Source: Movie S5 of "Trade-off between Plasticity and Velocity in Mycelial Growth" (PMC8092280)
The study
The authors grow filamentous fungi in PDMS microfluidic devices with channels 1 µm wide and 50 or 100 µm long, narrower than the hyphae, and film growth to study how cell polarity and growth rate are related when a hypha is forced to change shape.

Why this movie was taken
It follows a polarity-related marker in Neurospora crassa hyphae at the channels. The strain expresses GFP-tagged CHS-1, a class III chitin synthase. CHS-1 marks the Spitzenkörper, the vesicle cluster at the tip of a growing hypha, and also septa (cross walls) while they form. Upper panel: transmitted light (DIC). Lower panel: the same field, GFP in green; its overall background is much brighter in the last frame than in the first. The narrow horizontal lines are the channels; hyphae are seen on the left at the start. One frame every 10 min for 6 h, clock in hours:minutes. Scale bar 20 µm.

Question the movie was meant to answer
How do hyphal growth, hyphal shape and the distribution of CHS-1-GFP behave over time around the narrow channels?

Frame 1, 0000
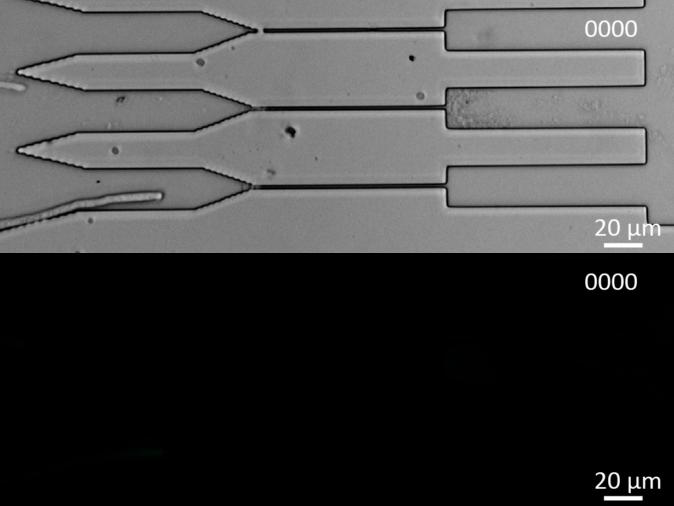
Neurospora crassa hyphae extend only at their tips. Turgor pushes on a soft apical wall while motors carry vesicles of wall material and synthases along the cytoskeleton to the Spitzenkörper, which feeds them to the apex. CHS-1, a chitin synthase, travels in this supply, so a compact CHS-1-GFP spot at the apex would report focused, polarised delivery, and a band across the hypha would report a septum being built. Behind the tip, the connected mycelium supplies cytoplasm and membrane by bulk flow.

The experiment asks whether this machinery stays focused when a hypha must squeeze into a 1 µm channel, where the tip has to narrow and vesicles supplied from a wide hypha must pass through a small cross-section, and whether it can rebuild its normal shape if it emerges.

For now the hyphae are still unconfined. One, roughly 4 µm wide and so several times wider than the channel, has its rounded tip about 50 µm short of the lowest channel; another just enters the field beside the upper chambers. No hypha is visible in any of the channels, which are about 100 µm long. CHS-1-GFP is barely detectable, with only a faint trace along the lower hypha, so a Spitzenkörper cannot be resolved; that does not show it is absent.

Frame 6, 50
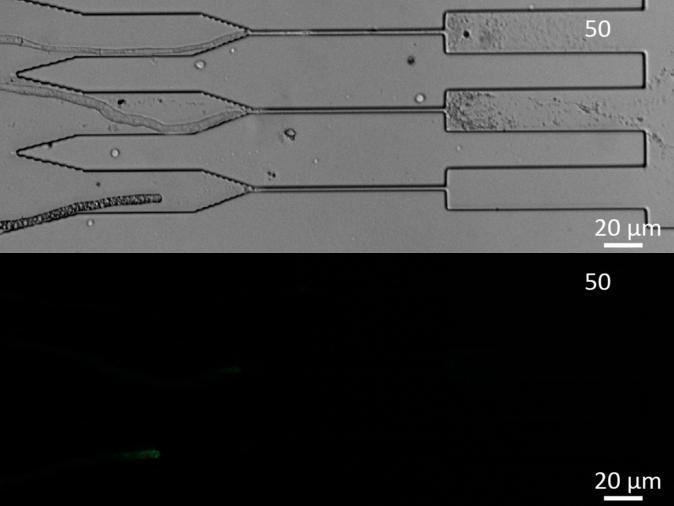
One hypha appears to burst soon after entering its channel, a second arrives at the next, and a third has stopped. The upper hypha enters the field and grows along its chamber wall at roughly 4–5 µm/min, fast enough to require bulk cytoplasm and vesicle supply from behind, reaching the channel mouth by 30 min. By 40 min its material occupies about 30 µm of the channel, but the hypha behind has shrunk from about 5.5 to 4 µm across, cross walls now show along it, and the previously clean exit chamber holds fine granules and a round droplet. Rupture of the deformed apex explains all three: turgor drives cytoplasm out through the empty channel, and the hypha deflates. Neurospora tips are reported to rupture often in such channels (PMC8262946). The break itself falls between frames.

The middle hypha nearly pauses from 10 to 30 min, then resumes, bends along the wall and arrives at its channel mouth, with a faint CHS-1-GFP patch at its tip.

The lower hypha is not growing: its tip has not moved, and its cytoplasm turns granular, probably through vacuolation or decline. Its signal is the brightest, yet spread over about 20 µm rather than a compact Spitzenkörper. This may be undirected CHS-1 or autofluorescence, so brightness alone does not report growth.

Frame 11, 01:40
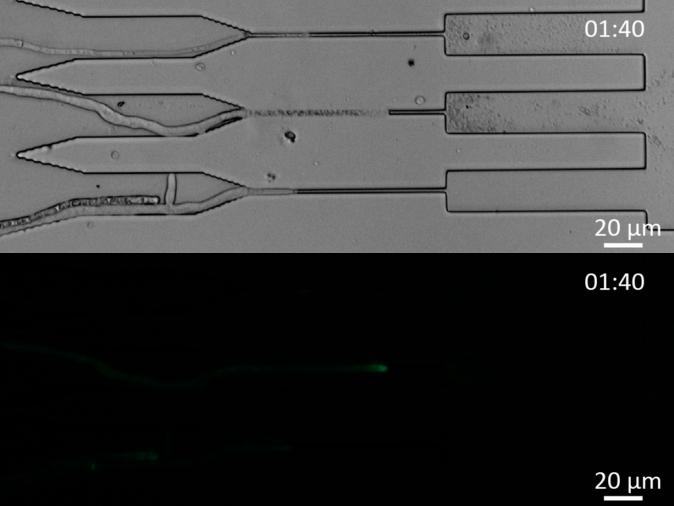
Narrowing alone does not slow growth, yet the middle hypha stops inside its channel. It squeezes in and advances about 45 µm by 01:00 and a further 35 µm by 01:10, reaching roughly 75 µm at about its unconfined speed, so turgor and vesicle supply still drive its deformed apex. It then halts abruptly and its confined cytoplasm turns granular from 01:20, like the arrested lower hypha. Unlike the upper hypha, it does not visibly deflate behind, but its exit chamber already held debris, so a small leak could go unseen. CHS-1-GFP still marks its tip at 01:40, in a streak trailing behind the apex. Tip signal therefore persists without extension; it may be retained, misdirected synthase or autofluorescence. Failing delivery or tip damage could explain the arrest, but cause and order are unresolved.

The upper hypha stays deflated, with broken-looking contents about 30 µm into its channel, as expected after a burst.

A new hypha passes the arrested lower one at about 3.5 µm/min and by 01:40 is nearly 30 µm into its channel, with faint CHS-1-GFP near its tip. Behind the mouth it has put out a lateral branch, establishing a second growth site; whether confinement triggered it is unproven.

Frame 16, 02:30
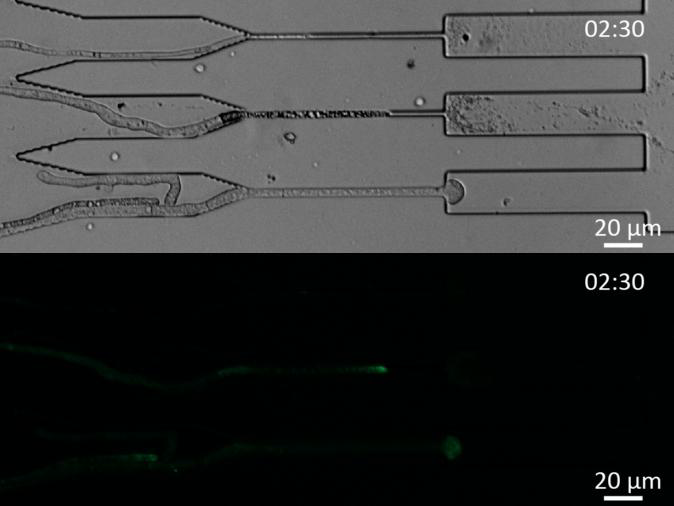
The newcomer, now the active lower hypha, crosses its whole channel but loses polarity where it emerges, switching from tip extension to swelling. Inside, its apex advances roughly 4.5 µm/min, no slower than in the open, and reaches the exit by 02:00 with compact CHS-1-GFP at the tip, so confinement alone had not scattered delivery. The tip then barely protrudes by 02:10 and inflates into a bulb about 13 µm wide by 02:30, about twice the width of the free hypha behind. CHS-1-GFP now fills the bulb, as expected if vesicles reach its whole surface and turgor stretches all of it. Gradual enlargement without bursting suggests continued wall building, although passive inflation of a weak apex contributes in principle. Slowing precedes visible dispersal, but varying focus and brightness blur the order.

Behind the tip the hypha is already septating. A CHS-1-GFP spot at 02:00 marks a cross wall before the channel mouth, and by 02:30 others show behind the branch base and about 20 µm inside the channel, so septa can form under confinement. The lateral branch turns back along the chamber wall, extends quickly until about 02:10, then nearly stops.

The middle hypha stays arrested, still with tip signal. Its granular part ends at a cross wall about 13 µm before its channel mouth, with normal-looking cytoplasm behind, so the damage is contained.

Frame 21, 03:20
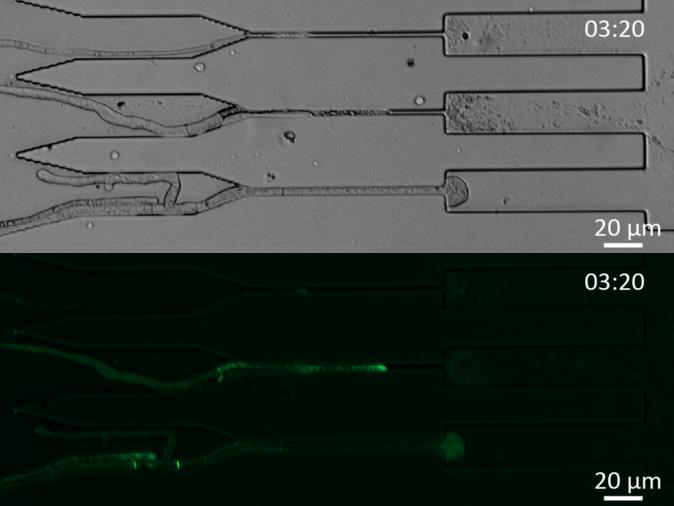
The lower hypha has nearly stopped expanding at its apex and keeps dividing its length into compartments. The bulb widens only from about 13 to 16 µm in 50 min without forming a new tip, and its CHS-1-GFP stays spread out, so polarity is not restored. The lateral branch is also stalled, with only a short side bud. Behind, two sharp CHS-1-GFP bands cross the hypha on either side of the branch base by 03:20, adding septa to those already present. In Neurospora, CHS-1 reaches a septation site about two minutes before membrane ingrowth and follows the closing edge (PMC4011870), so a band marks a wall being built at that moment. Because background brightness also rises, these localised bands are stronger evidence than overall intensity.

The middle hypha resumes growth from the living compartment behind its damaged segment. By 03:00 a smooth branch leaves that compartment just behind the old cross wall and runs alongside the granular one. It enters the same channel by 03:10 and is about 35 µm inside by 03:20, with a CHS-1-GFP patch near its front, pressing the dead segment into a thin dark strip against the channel wall. Refilling of the old segment is unlikely, because that segment keeps its granular contents and cross wall at the mouth. A polarised tip can therefore push into a channel already occupied by a dead hypha. The original tip stays arrested despite its signal.

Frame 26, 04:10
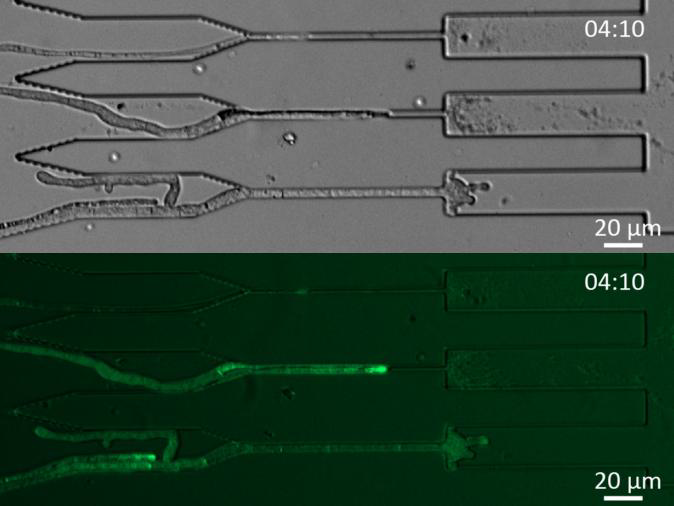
The lower hypha rebuilds polarity from its bulb, but at several sites instead of one. A corner pushes out by 03:30, and by 04:10 the bulb is a star of short lobes. The longest, about 10 µm, has local CHS-1-GFP enrichment at its tip. This supports renewed focused delivery, although it gains only a few micrometres per 10 min, against roughly 45 µm in the channel. Competing outlets probably divide the vesicle supply.

Septation meanwhile advances through the channel. The bands beside the branch base fade despite rising background, fitting chitin synthase leaving completed septa. A new CHS-1-GFP band appears about 45 µm inside the channel at 03:40–03:50 and another about 85 µm inside at 04:00–04:10. Cross walls are thus probably being added toward the swollen tip, each subdividing the confined hypha.

In the middle hypha, the new branch pushes on through the dead segment, to about 50 µm by 03:30, and comes to rest within some 10–15 µm of the old tip by 03:40, where clumped remains persist. It does not pass that tip, perhaps because the old wall and compacted debris block it, or because its own growth fails. The bright old tip still does not mean extension. The upper hypha and lateral branch remain stalled.

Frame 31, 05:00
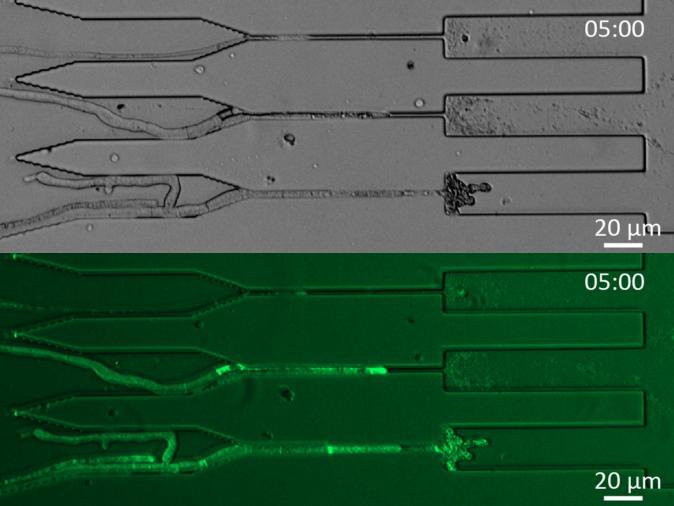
The lower hypha loses its front compartments soon after rebuilding polarity. Its longest lobe barely advances after 04:20. By 04:40 the channel segment beyond 85 µm, where a CHS-1-GFP band had formed, already looks altered, and by 04:50 the star-shaped bulb and everything down to 45 µm inside the channel have abruptly turned coarse and granular, as expected if cytoplasm collapses or lyses. The damage stops sharply at 45 µm, exactly where the CHS-1-GFP band had formed about an hour earlier and a cross wall shows by 04:30; cytoplasm behind it stays much smoother. A septum built under confinement therefore contains the damage. In Neurospora, Woronin bodies seal septal pores after wounding (PMC2690989), which would close it, although plugging cannot be seen. What triggered the collapse is not visible.

CHS-1-GFP signal brightens abruptly at that boundary and in the segment between the two septal sites, but also in the granular bulb, so it may mix septal synthase with autofluorescence from dying cytoplasm. This strengthens the warning that brightness is not growth.

The stalled lateral branch pushes out a thin new tip from about 04:20, before the collapse. It is roughly 6 µm long by 04:40 and then nearly pauses, so the loss of the front did not start this growth.

In the middle hypha the regrown branch makes no further progress; differences in how clumpy its channel segment looks follow focus. The upper hypha stays collapsed.

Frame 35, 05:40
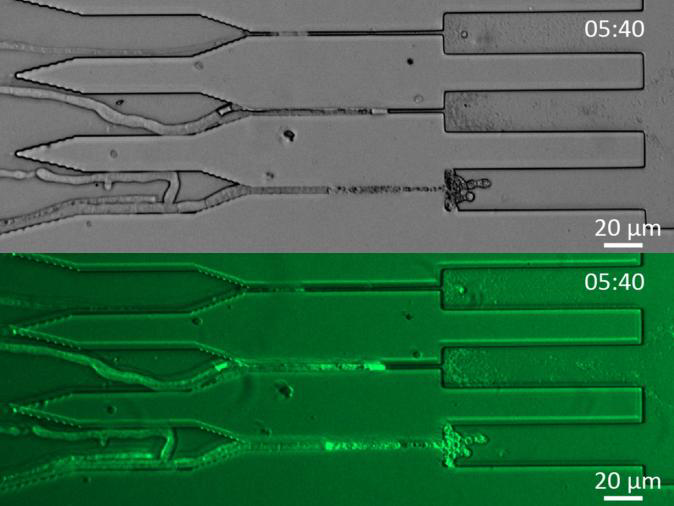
The lower hypha now grows from its intact rear compartments, while its sealed-off front continues to degrade. The thin tip of the lateral branch, nearly paused around the collapse, lengthens again between 05:10 and 05:20, then faster, and reaches the edge of the field by 05:30 to 05:40, at least 12 µm beyond its 05:00 position. CHS-1-GFP gathers at this tip by 05:20, as expected for renewed focused delivery, though a Spitzenkörper is not resolved. Vesicle supply and turgor thus survive behind the damage and are used at another outlet. Sealing of the front may have raised supply here, but the branch had restarted before the collapse, so redirection remains an inference.

In the channel, the damage boundary stays about 45 µm inside, as expected if a plugged septum holds. Behind it a fresh CHS-1-GFP band crosses the living segment about 30 µm inside at 05:20–05:30, probably another septum, so this confined cytoplasm can still target chitin synthase. Beyond the boundary, cytoplasm breaks into beads and the lobes show rounded, vacuole-like bodies without lengthening. CHS-1-GFP remains bright at the boundary but becomes patchy beyond it, fitting breakdown rather than organised delivery.

The middle and upper hyphae stay arrested, the middle one still with tip signal.

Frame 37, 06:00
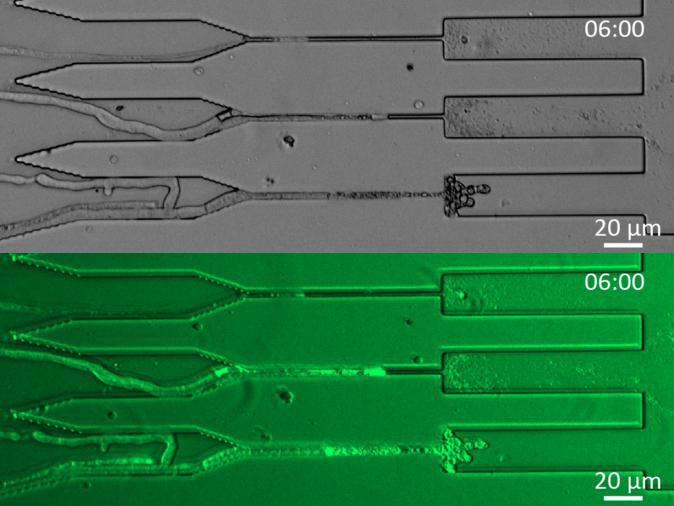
The hyphae show no clear new growth in the channels over these last 20 minutes. In the lower hypha, the boundary stays about 45 µm inside, with smooth cytoplasm behind it and beaded, vacuole-like remains in front, so the probable plugged septum still protects the rear compartment. The dead-looking lobes keep their outlines, as expected if their walls outlast the cytoplasm. The lateral branch already reaches the field edge, so whether its tip keeps extending cannot be seen.

CHS-1-GFP remains bright at the boundary and at the middle hypha's arrested tip. Background rises at 06:00, so the general brightening is not evidence of more synthase.

Only one hypha crossed a channel here: it kept a focused apex while confined, swelled at the exit and then made several slow tips before collapsing. This fits polarity being harder to re-establish after the channel than to maintain within it, but one crossing cannot separate that from damage or poor health.

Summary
Neurospora hyphae grow where turgor pushes out an apex supplied with wall-building vesicles, some carrying CHS-1. In the channels the apex must deform while this supply passes through a narrow cross-section. The upper hypha entered and, by 00:40, had probably burst: it thinned behind, and granules and a droplet appeared in its clean exit chamber. The middle one reached about 75 µm by 01:10, stopped and turned granular up to a cross wall before the mouth. From about 03:00 a branch left the living compartment behind that wall, pushed into the same channel beside the dead segment, and halted short of the old tip by about 03:40. A newcomer overtook an already arrested hypha, branched before the channel and crossed it by about 02:00 with a compact CHS-1-GFP tip. It then swelled into a bulb with spread-out signal, nearly stopped expanding by 03:20 and put out several slow lobes by 04:10, while septa formed along it from 02:00 onward, including inside the channel. By 04:50 its front had collapsed back to a septal site about 45 µm inside. Its lateral branch had started a thin new tip at 04:20, which reached the field edge by 05:30–05:40.

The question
Partly answered. Hyphae entered channels narrower than themselves and kept their speed there, about 4–4.5 µm/min, with apical CHS-1-GFP. After the exit, growth changed from elongation to swelling and CHS-1-GFP spread through the bulb (02:30, 03:20). Polarity returned only as slow, multiple lobes, one with local enrichment (04:10), before collapse. This fits confinement leaving tips fragile and disturbing polarity mainly at emergence. Only one hypha crossed here, and an unconfined hypha also arrested, so poor health could contribute. However, the study's nuclear-GFP movie shows similar swelling at several exits, though some hyphae stay tubular, and in its high-osmolarity movie of this marker a hypha leaves the channel as a tube, which suggests turgor matters. Slowing and dispersal cannot be ordered securely, and rising background prevents comparing CHS-1 amounts over time.

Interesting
The middle hypha's arrested tip stays bright from 01:40 to 06:00. CHS-1 may be trapped there, or dying cytoplasm may autofluoresce. The persistence is clear, its source is not. Photobleaching recovery, untagged controls and a vesicle dye would help separate these.

The lower hypha's collapse stops exactly where a CHS-1-GFP band had formed at 03:40–03:50. I am confident that a septum built under confinement contained the damage; pore plugging is inferred. Redirected supply to the branch is less certain, since it restarted before the collapse and only sped up afterwards. A Woronin body marker, *hex-1* mutants and laser injury of the front compartment could test both.

In the middle hypha, a new branch squeezes past its own dead segment in a channel already narrower than one hypha (03:20). Its course beside the old compartment is clear at the mouth; whether it runs beside or inside the old wall deeper in the channel is not. Pulse-labelled wall staining or electron microscopy would show this.

